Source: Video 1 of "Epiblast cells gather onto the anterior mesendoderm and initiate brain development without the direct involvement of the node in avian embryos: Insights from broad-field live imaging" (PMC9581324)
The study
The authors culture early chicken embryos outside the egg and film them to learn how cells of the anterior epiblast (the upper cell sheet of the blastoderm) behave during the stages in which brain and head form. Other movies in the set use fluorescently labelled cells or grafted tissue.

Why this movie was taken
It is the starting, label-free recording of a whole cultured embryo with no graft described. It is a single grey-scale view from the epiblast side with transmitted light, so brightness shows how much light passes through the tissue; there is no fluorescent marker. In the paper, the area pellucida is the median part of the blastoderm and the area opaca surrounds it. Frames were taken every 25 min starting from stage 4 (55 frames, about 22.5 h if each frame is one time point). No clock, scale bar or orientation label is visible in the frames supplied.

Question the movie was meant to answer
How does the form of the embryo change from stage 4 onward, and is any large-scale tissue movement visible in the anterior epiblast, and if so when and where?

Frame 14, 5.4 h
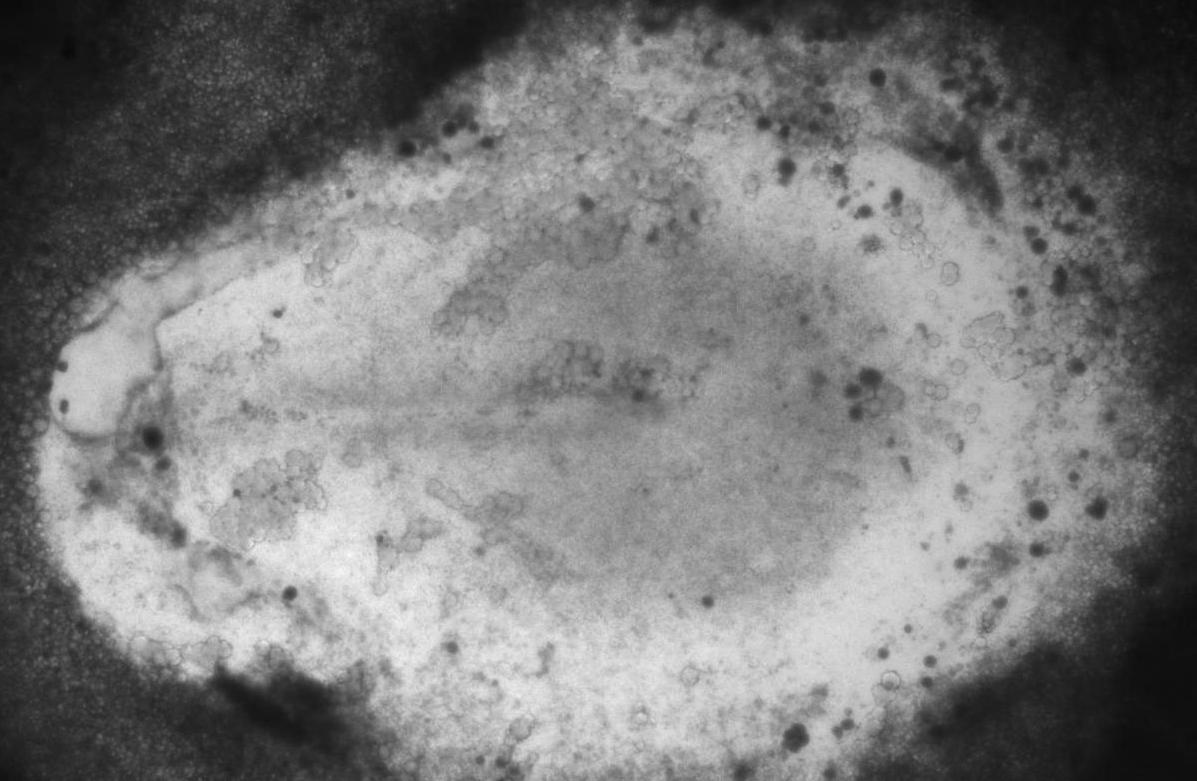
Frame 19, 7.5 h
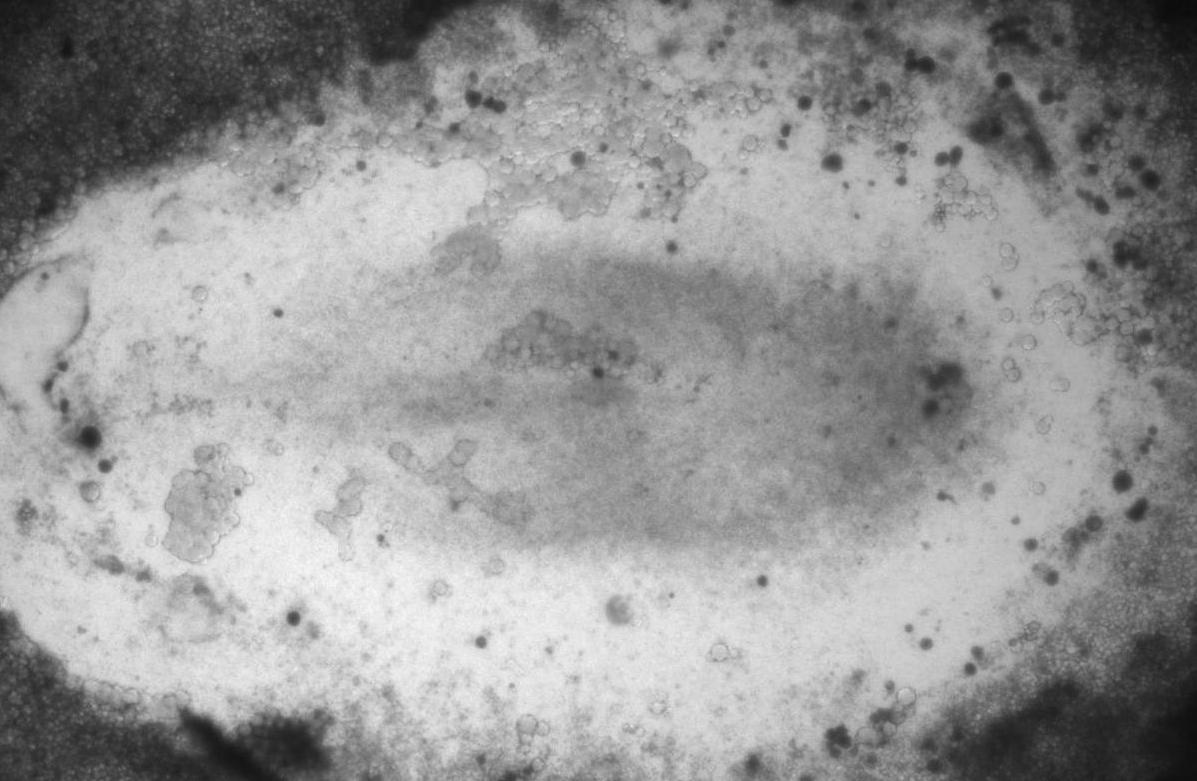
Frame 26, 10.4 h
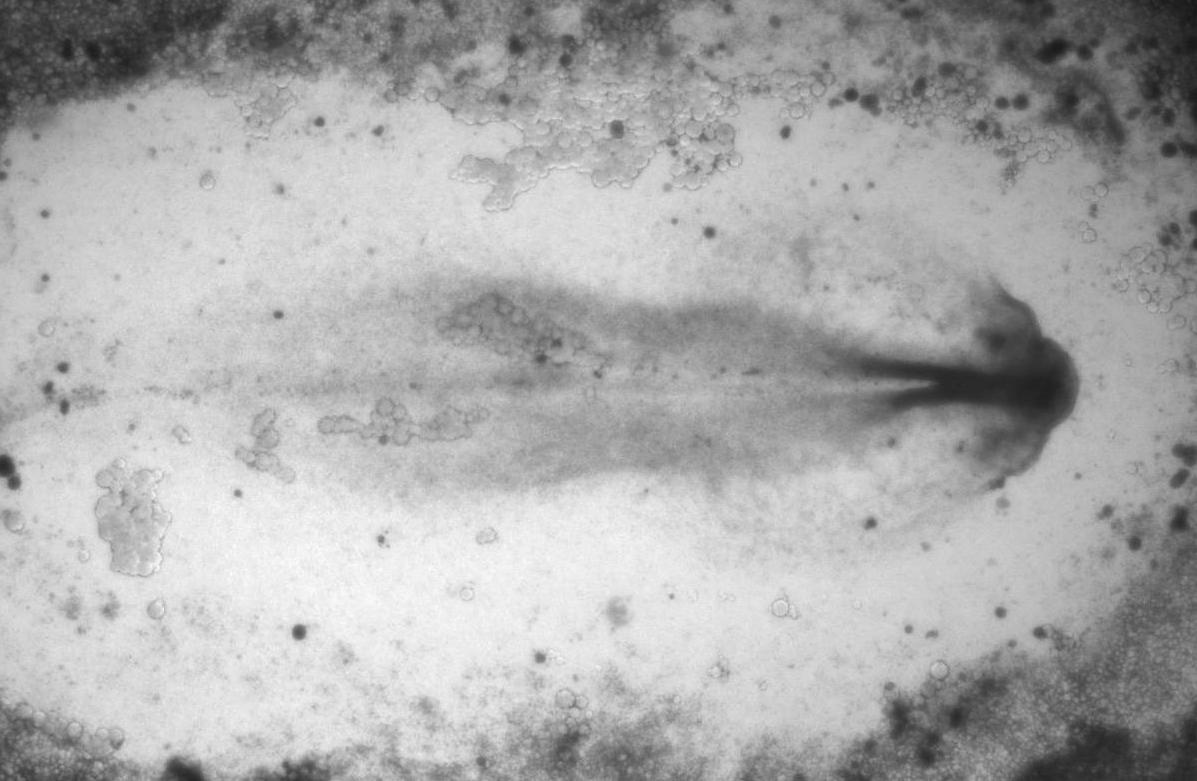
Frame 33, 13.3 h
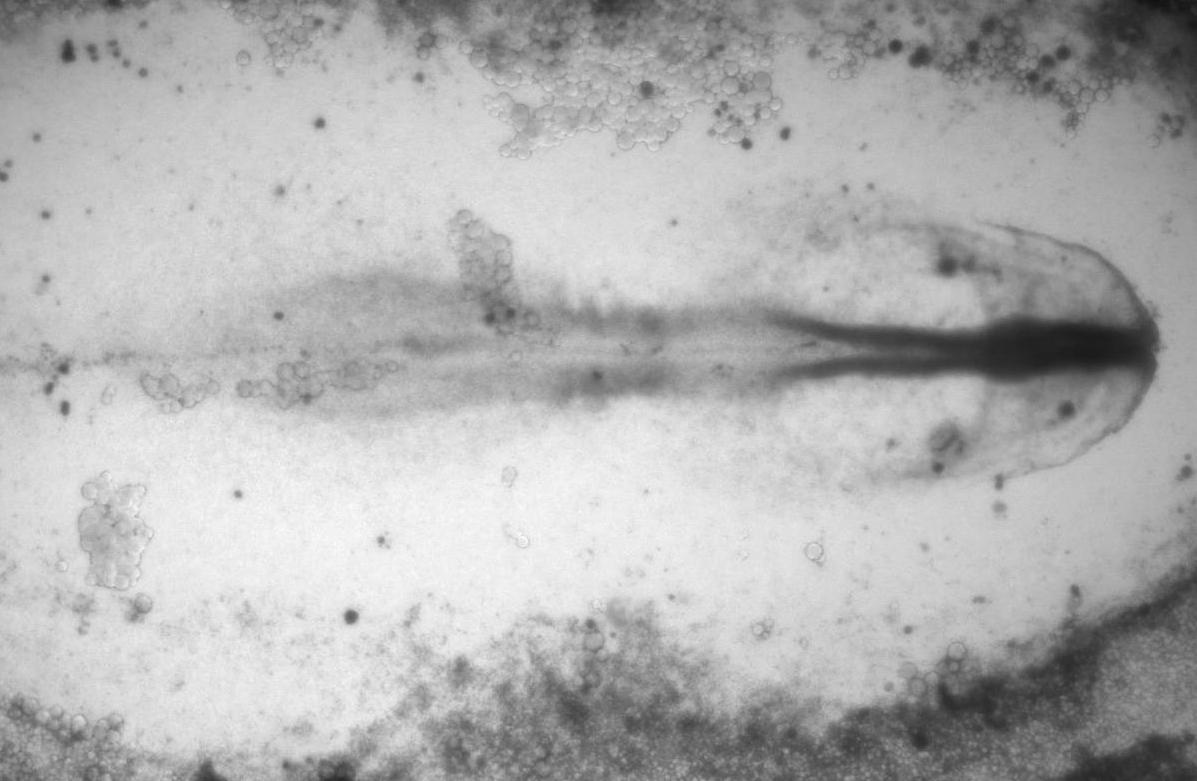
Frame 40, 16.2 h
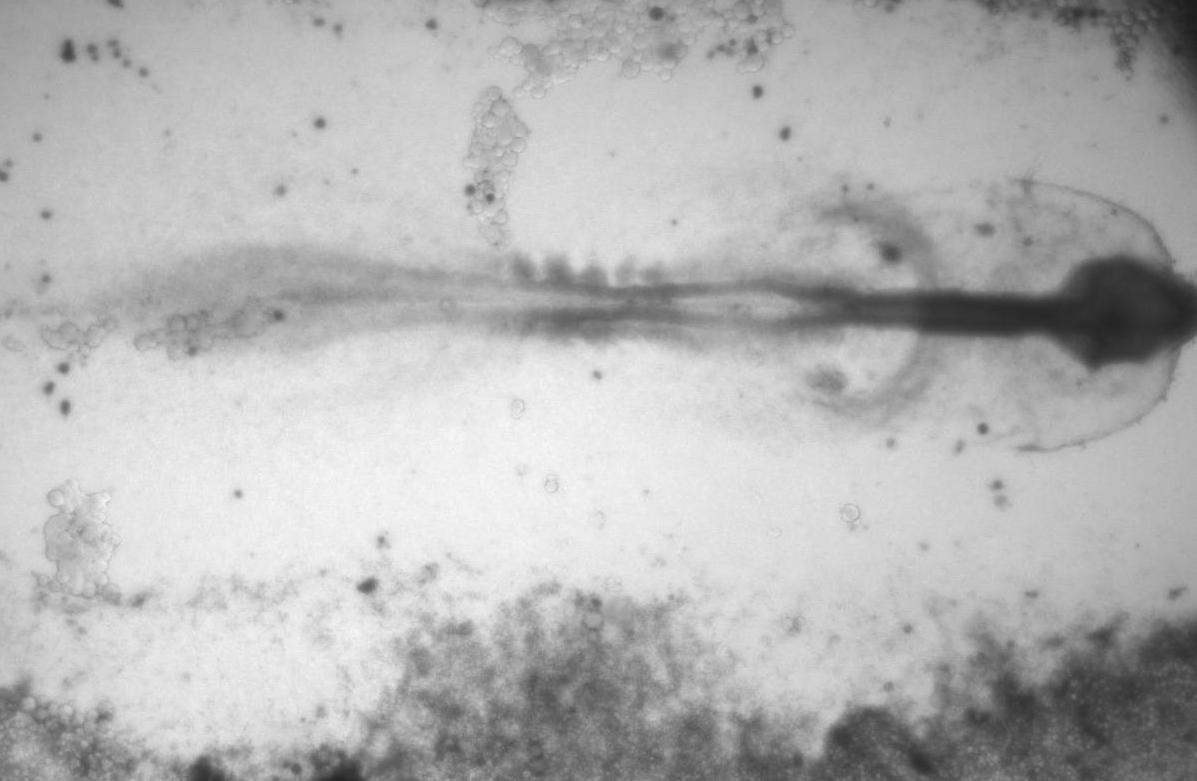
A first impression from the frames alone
A patch beside the node leaves the midline to one side, turns about 90 degrees, and keeps moving outward while the axis narrows. Seen: at 3.8 to 5.4 h the patch lies on or next to the midline at the streak tip, elongated along the axis. It sits clearly off the midline by 6.2 to 7.5 h. Between about 11.2 and 13.8 h it changes from axis-parallel to perpendicular to the axis, and by 17.1 h it lies wholly outside the trunk. A patch on the other flank instead stays near the posterior midline and moves tailward. The notes record outward motion at 7.5 h, but not the reorientation or the opposite fates of the two patches. Known: in chick, cells around the node move leftward at about stages 4 to 5 and contribute to left-right asymmetry. Inference: the first sideways step could record that movement. The later turn suggests that lower-layer strain beside the forming somites is mediolateral while the neural plate strains along the axis. A local tear or passive spreading on one side is the simple alternative.

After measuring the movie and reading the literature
Yolky raft slips sideways, then turns sideways
In one cultured chick embryo, one yolky cell patch near the midline slipped to one side and later turned about 90 degrees while its tracked ends stayed about the same distance apart, in a period when midline tissue was moving tailward past the flanks; why it slipped is not known.

Untested first. There is one embryo, no layer label, no scale, unproved handedness and no perturbation. The other movies opened show only epiblast, so repetition cannot be checked. One test, deformation inside the patch, came out against rigid turning, though it is probably contaminated by the plate seen through it.

What is seen. One yolk-filled patch lies on the streak tip at the start and can be followed in every frame. Between about 3 and 8 h its posterior end goes from 14 to 67 px off the midline, and its anterior end from 10 px on one side to 30 px on the other. Between 11 and 14 h the line joining its ends turns from 35 to 85 degrees, reaching 93 at frame 36, and it then leaves the trunk. The first reader's observation is right in timing, flank and angle.

What changes in the reading. The chain on the other flank does not just stay near the midline. While the patch moves out, the chain moves in by 55-75 px, and the gap between them hardly changes (105 to 111 px). Upper-lateral tissue moves the same way. Three of six landmarks clearly share this shift; the anterior spot shares it weakly, and a posterior patch and a blob do not. Tracks near the midline in frames 14-24 barely move sideways. A local one-sided slip is therefore likelier than not, but a whole-sheet slide is excluded.

During the turn the distance between the patch's tracked ends stays at 97-110 px, so stretching across the axis is not seen between those points. On the lower flank midline tissue runs tailward by about 80 px in six frames while tissue further out runs headward; the upper flank shows a weaker form. Such shear could turn the patch by about the amount seen. Against this, tracks next to the patch are few and irregular, two medial bins in a check show no flow difference, and the chain on the other flank turned earlier, so the mirror-image prediction was met by two of two rafts only after the fact.

Cause. The slip may echo the leftward node movement that reviews place at stage 4, but it lasts longer here, and the lopsided blastoderm makes tension in this culture the better candidate. Neither was tested.

Source paper. Figure 1B, a frame from this movie, shows the patch without comment; the legends are silent, and the passages read do not mention it. Gros 2009 could not be opened, so absence from print is weakly tested.

Next: label the lower layer left and right of the node in several embryos and score slip direction.

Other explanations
1. Asymmetric culture tension, tear or blastoderm shape drives phase 1. For: this blastoderm has a bay in its lower posterior rim and the paper says area pellucida shape is laterally asymmetrical. Against: nothing measured. 0.4.

2. Right flank converging with the plate and left flank spreading, with no common slide. For: tracks near the midline barely shift in frames 14-24; far landmarks do not slide. Against: the midline patch leaves the midline and the patch-chain gap is nearly constant. 0.35.

3. Leftward node movement (known). For: adjacent, same side if the view is not mirrored. Against: reviews put it at stage 4; here it lasts to about 8 h and reaches a lateral chain. 0.2, as a partial cause.

4. Phase 2 is deformation or local lateral pull, not shear rotation. For: affine stretches 1.34-1.43; the posterior end moves out faster than the tissue lateral to it. Against: two-point length constant. 0.35.

5. Loose clump on the surface. For: shape kept while turning. Against: it was never seen to jump or detach, but attachment is untested. 0.15.

6. Parallax, tilt, drift. Against: values are relative to the axis in the same frame and too large for layer separation (inference). 0.05.

Rivals overlap and do not sum to 1.

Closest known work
Nearest opened: PMC12504268, review: counterclockwise/leftward cell movement in the chick node before notochord formation, actomyosin-dependent (citing Gros 2009, Cui 2009). Same: transient one-sided displacement beside the node. Differs: node cells, not yolky lower-layer rafts; shorter reach; no later 90 degree turn.
PMC9511907 (opened in passages): leftward node rotation at stage 4; same differences.
PMC11831138 (opened in passages): asymmetric epiblast flows before node formation; other layer and stage.
PMC9017232 (opened in passages): epiblast convergence st. 5-7; other layer.
PMC2993078 (Gros 2009): not in the open collection, not read. PMC10690059: abstract opening only, later hindgut endoderm.
Left as new, in one embryo: a yolky raft beside the node moving off the midline together with a chain from the other flank, and its later turn. Searches cover titles and abstracts only; older endoderm mapping was not reachable.

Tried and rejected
Affine fit inside the patch: gave stretch up to 1.43 and less rotation than the end line; it speaks against rigidity. I suspect plate texture but did not prove it. Ten-frame velocity bins: mixed layers, and several bins run against both phases (listed in best_explanation). Six-frame bins excluding patch points: cleaner, but small n near the patch. Mirror-symmetry axis jumped in some windows (e.g. 453 at frame 16, 366 and 362 at frames 22 and 24), so those values were replaced by hand. Column profiles of the streak jumped between ridges. Tracks P_mid and C_ant drifted and were dropped. Heart shape for handedness: inconclusive. A whole-sheet rigid slide was rejected because outer landmarks do not share it. 'Stays near the midline' for the other patch was rejected for frames 8-22, when it moves inward.

